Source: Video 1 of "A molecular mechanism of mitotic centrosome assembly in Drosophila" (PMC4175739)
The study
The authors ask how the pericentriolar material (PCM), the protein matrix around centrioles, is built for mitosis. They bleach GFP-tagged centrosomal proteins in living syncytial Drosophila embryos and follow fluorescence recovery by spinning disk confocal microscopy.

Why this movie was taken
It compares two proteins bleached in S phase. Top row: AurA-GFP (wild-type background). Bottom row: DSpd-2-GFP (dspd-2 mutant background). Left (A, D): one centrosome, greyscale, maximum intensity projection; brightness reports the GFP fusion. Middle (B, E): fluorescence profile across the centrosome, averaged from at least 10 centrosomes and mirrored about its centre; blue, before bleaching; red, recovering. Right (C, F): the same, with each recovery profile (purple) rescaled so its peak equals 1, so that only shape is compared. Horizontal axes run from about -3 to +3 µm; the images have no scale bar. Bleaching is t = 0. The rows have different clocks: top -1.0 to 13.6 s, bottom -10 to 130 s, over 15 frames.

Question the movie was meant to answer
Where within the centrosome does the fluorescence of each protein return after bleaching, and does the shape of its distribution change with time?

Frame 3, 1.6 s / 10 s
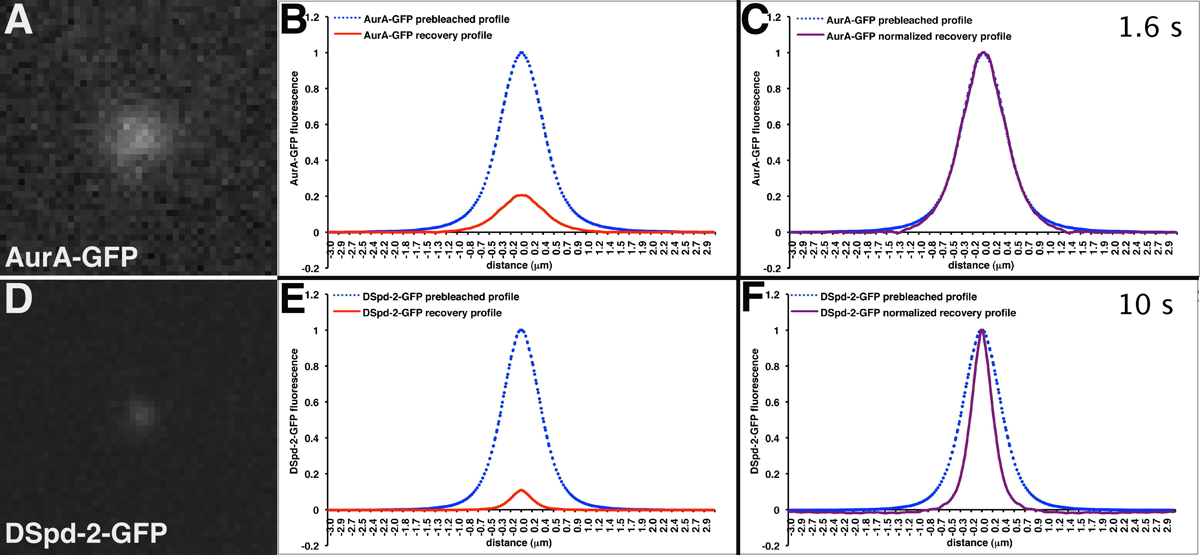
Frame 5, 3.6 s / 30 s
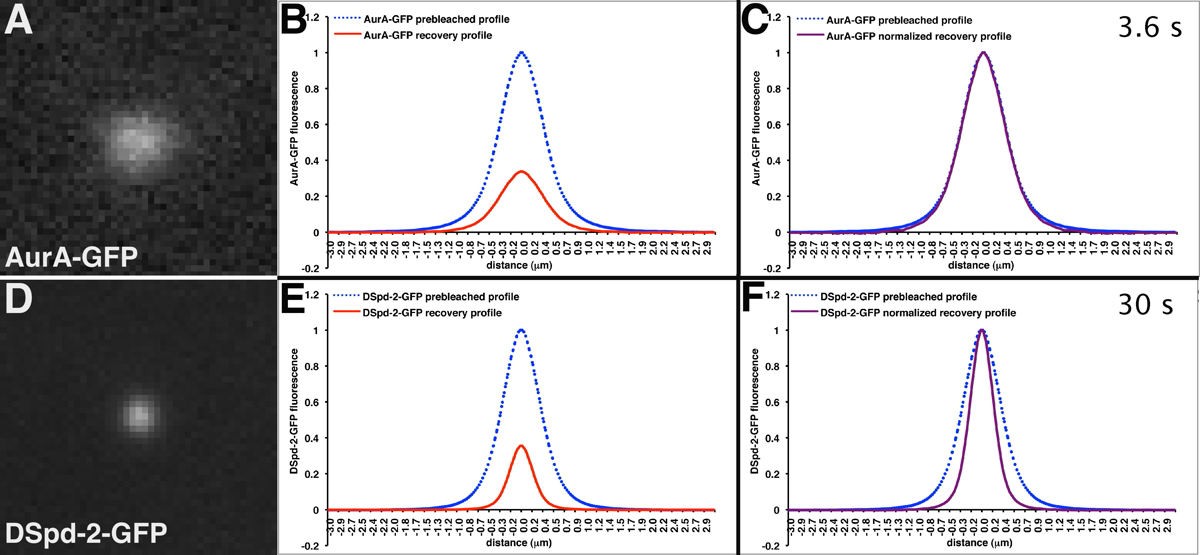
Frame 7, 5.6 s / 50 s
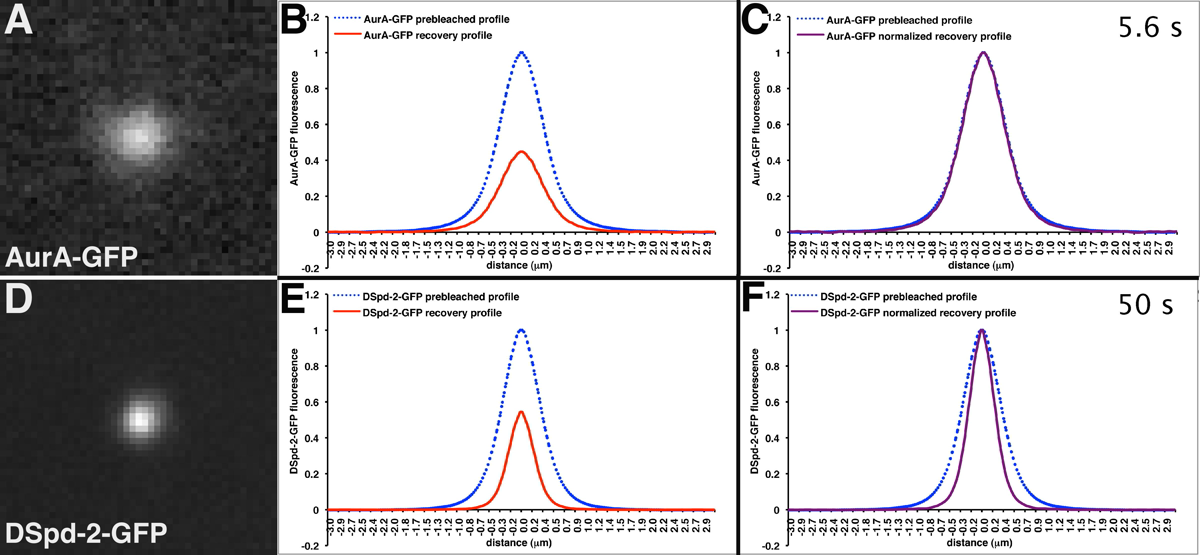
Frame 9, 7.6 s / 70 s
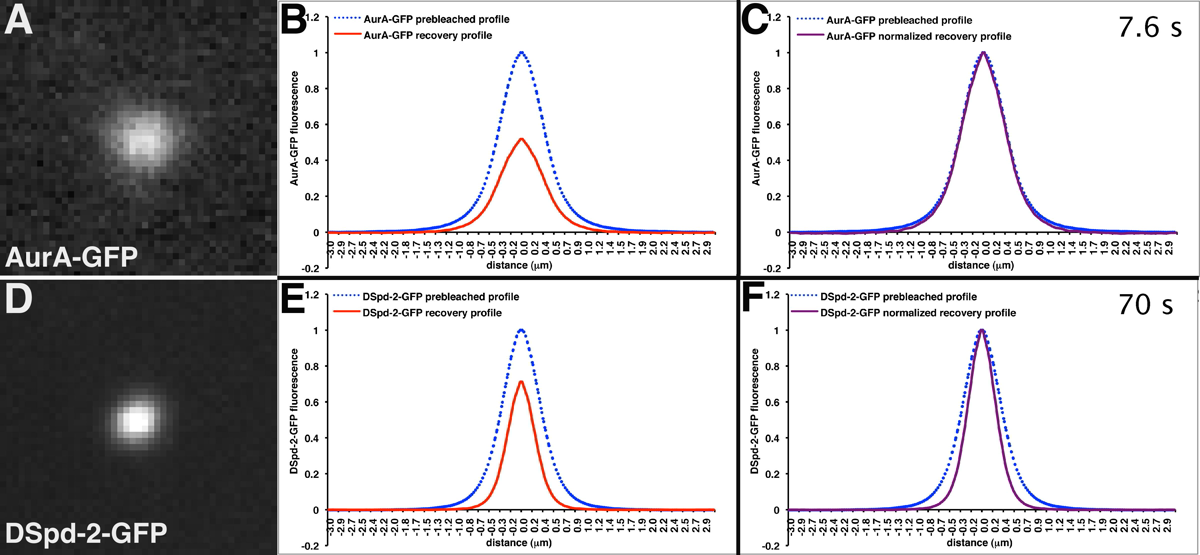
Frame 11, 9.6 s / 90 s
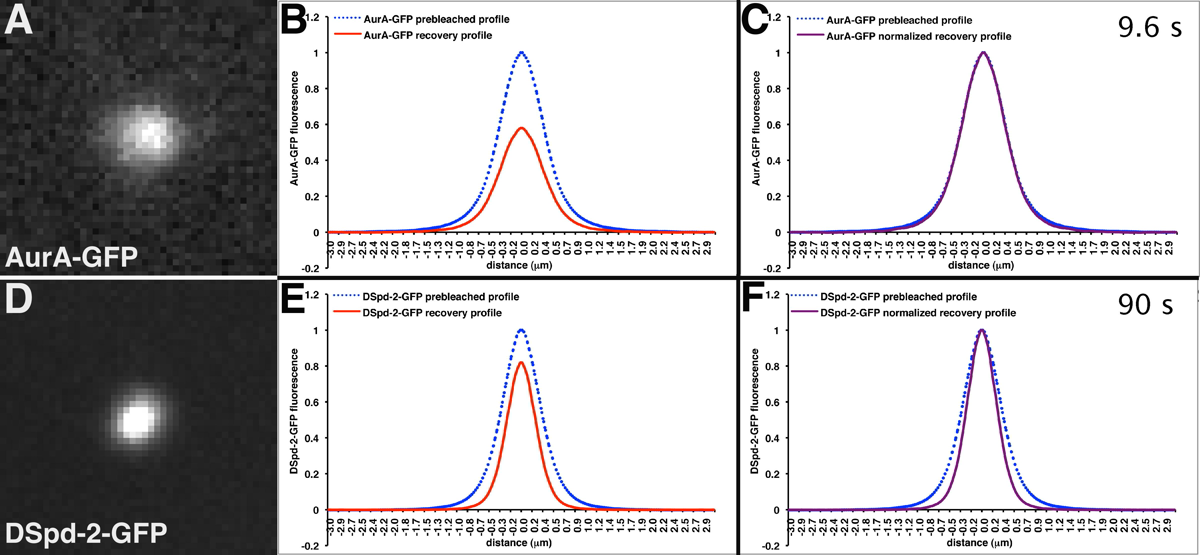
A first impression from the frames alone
Total DSpd-2 incorporation may stay nearly constant while the core slows. Frames and earlier readings: the central gain falls from about 25 points per 20 s at the start (11 to 36%) to 9-11 points later, while the half-height radius grows from about 0.19 to 0.30 µm. Inference: taking peak times radius squared as a crude proxy for total fluorescence, relative to before bleaching, the centrosome goes through roughly 0.03, 0.14, 0.25, 0.38, 0.52, 0.62 and 0.78 at 10, 30, 50, 70, 90, 110 and 130 s. That is close to a straight line, perhaps slightly accelerating, with no clear slowing. First-order exchange should slow as dark molecules are replaced, as AurA does at constant shape. Constant intake would instead suggest a fixed set of centriolar loading sites, with few new molecules leaving within two minutes, so turnover would be lost mainly from the old outer scaffold. The proxy assumes similar profile shapes and overstates the total, because the original outer tails are broader.

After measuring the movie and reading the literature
Averaged total Spd-2 refills steadily as core slows
In one averaged set of bleached fly centrosomes, total Spd-2 returns at a nearly steady rate for two minutes while the bright centre slows, as expected if Spd-2 is loaded at the centriole and moves outward, but none of the five single centrosomes that could be measured shows a clearly steady rate.

The strongest claim kept is narrow: in one averaged data set of at least 10 centrosomes, total Spd-2 returns at a nearly steady rate for 130 s while the core slows. None of five single centrosomes repeats this clearly, and the tests that would settle it (unclipped 3D sums per centrosome, with neighbours) cannot be run on these files.

Spd-2 builds the matrix round fly centrioles, and the paper shows that it returns first at the centre and then spreads outward. I digitised every plotted profile and integrated it by area. The core rises from 0.11 to 1.0, slowing markedly, while its half-width grows from 0.19 to 0.30 µm. The total rises from 0.04 to 0.67 of the pre-bleach amount. Its second-half slope is 0.93 of the first-half slope, against 0.47 for the core and 0.57 for AurA. First-order exchange back to the starting amount fits badly, but exchange toward a larger final amount fits nearly as well as a line.

Several measurements went against constancy. A line integral slows and a volume-like sum accelerates; the area sum is preferred only by inference. Without the last frame, the late slope falls to about 0.8 of the early slope (arithmetic on), still within the bootstrap range of a straight line. The displayed centrosome slows to 0.75, which clipping alone could give. All three measured centrosomes in Video 3 slow, two of them in frames without clipping, and one in Video 2 levels off after 210 s. The first reader's proxy overstated the late totals.

The best account remains the paper's own: capture at the centriole and outward movement, so the core saturates while cumulative intake continues. Figure 2B shows centre and periphery passing their starting level by about 180 s, against simple replacement but consistent with net S-phase growth too. Figure 8E shows similar initial intake without Cnn. The cause is inferred; nothing counts loading sites or shows which molecules are lost.

The paper uses an 'initial linear phase' of 60 s as the incorporation rate and plots centre and periphery separately; I found no integrated total. The nearest paper opened, PMC9156973, already says that Spd-2 recovery mostly reports scaffold growth rather than classical turnover, and its Figure 5B, which I could not see, may show a similar curve. What is left is a quantitative corollary of known behaviour, not a new mechanism.

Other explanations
1. Net S-phase growth added to exchange. FOR: Figure 2B ends above 1; exchange with plateau 3 to 5 fits the averaged total nearly as well as a line (rms 0.016-0.014 against 0.010). AGAINST: of 12 unbleached neighbours in Video 3, 11 change by -4 to +10% and one falls to 0.73; all are clipped, so growth is blunted. About 0.5 that it contributes; compatible with the conveyor.
2. First-order exchange with plateau near 1. FOR: Video 3 fits give plateaux 0.90-1.12, tau 91-134 s, on clipped images. AGAINST: systematic misfit to the averaged total, profile widening, Figure 2B above 1. About 0.2.
3. Geometry and averaging: radial averages are not a 3D sum. FOR: three weights give slowing, straight and accelerating totals; single centrosomes slow. AGAINST: AurA slows under all three weights to 0.8-1.2 µm (its r² sum to 2.5 µm is too noisy to judge). About 0.35 that the exact straightness is a coincidence.
4. Quick inner and slow outer exchanging pools without movement. FOR: PMC11804907 says the flux had remained controversial because a gradient of turnover might look the same. AGAINST: the periphery accelerates in Figure 2B. About 0.1.

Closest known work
Nearest opened: PMC9156973. Spd-2-NG FRAP every 15 s, measured in a box round each centrosome (Figure 5B; legend read, graph not seen). It says Spd-2 and Cnn do not 'turn-over' in the classical sense and initial recovery 'largely reflects the growth of the scaffold'. LEFT AS NEW: only the number, that in one averaged data set the area-integrated total stays near linear to 130 s while the core slows; Figure 5B may already display something like it.
PMC3988887 (opened): inside-out flux of Cnn; unbleached Cnn rises steadily when microtubules are removed. Different protein.
PMC4533225 (opened): Spd-2 flux in brain cells and colchicine-treated embryos, levels roughly constant.
PMC11804907 (opened): Spd-2 recovery spreads outward; single-molecule distances on binding and leaving. A more direct test of flux.
PMC6733597 (opened): reviews the flux and the limit set by centriole size.
Conduit 2010 (rate of Cnn incorporation) was searched for and not found as an open paper.

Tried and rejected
Digitisation error: peaks, zero frame and tails agree within about 0.007. Tail background: subtraction leaves the r-weighted ratio at 0.99 against 0.95; integrating to 2.5 µm lowers it to 0.84 with more noise. Lack of sensitivity: the same routine finds slowing in AurA and in the DSpd-2 core. The reader's slight acceleration: not supported by the r-weighted sum, present only with r² weighting to 0.8-1.2 µm. Correction by neighbours: not usable, all 12 are clipped in every frame. The anti-Asl centrosome (Video 3B) was viewed but not quantified.

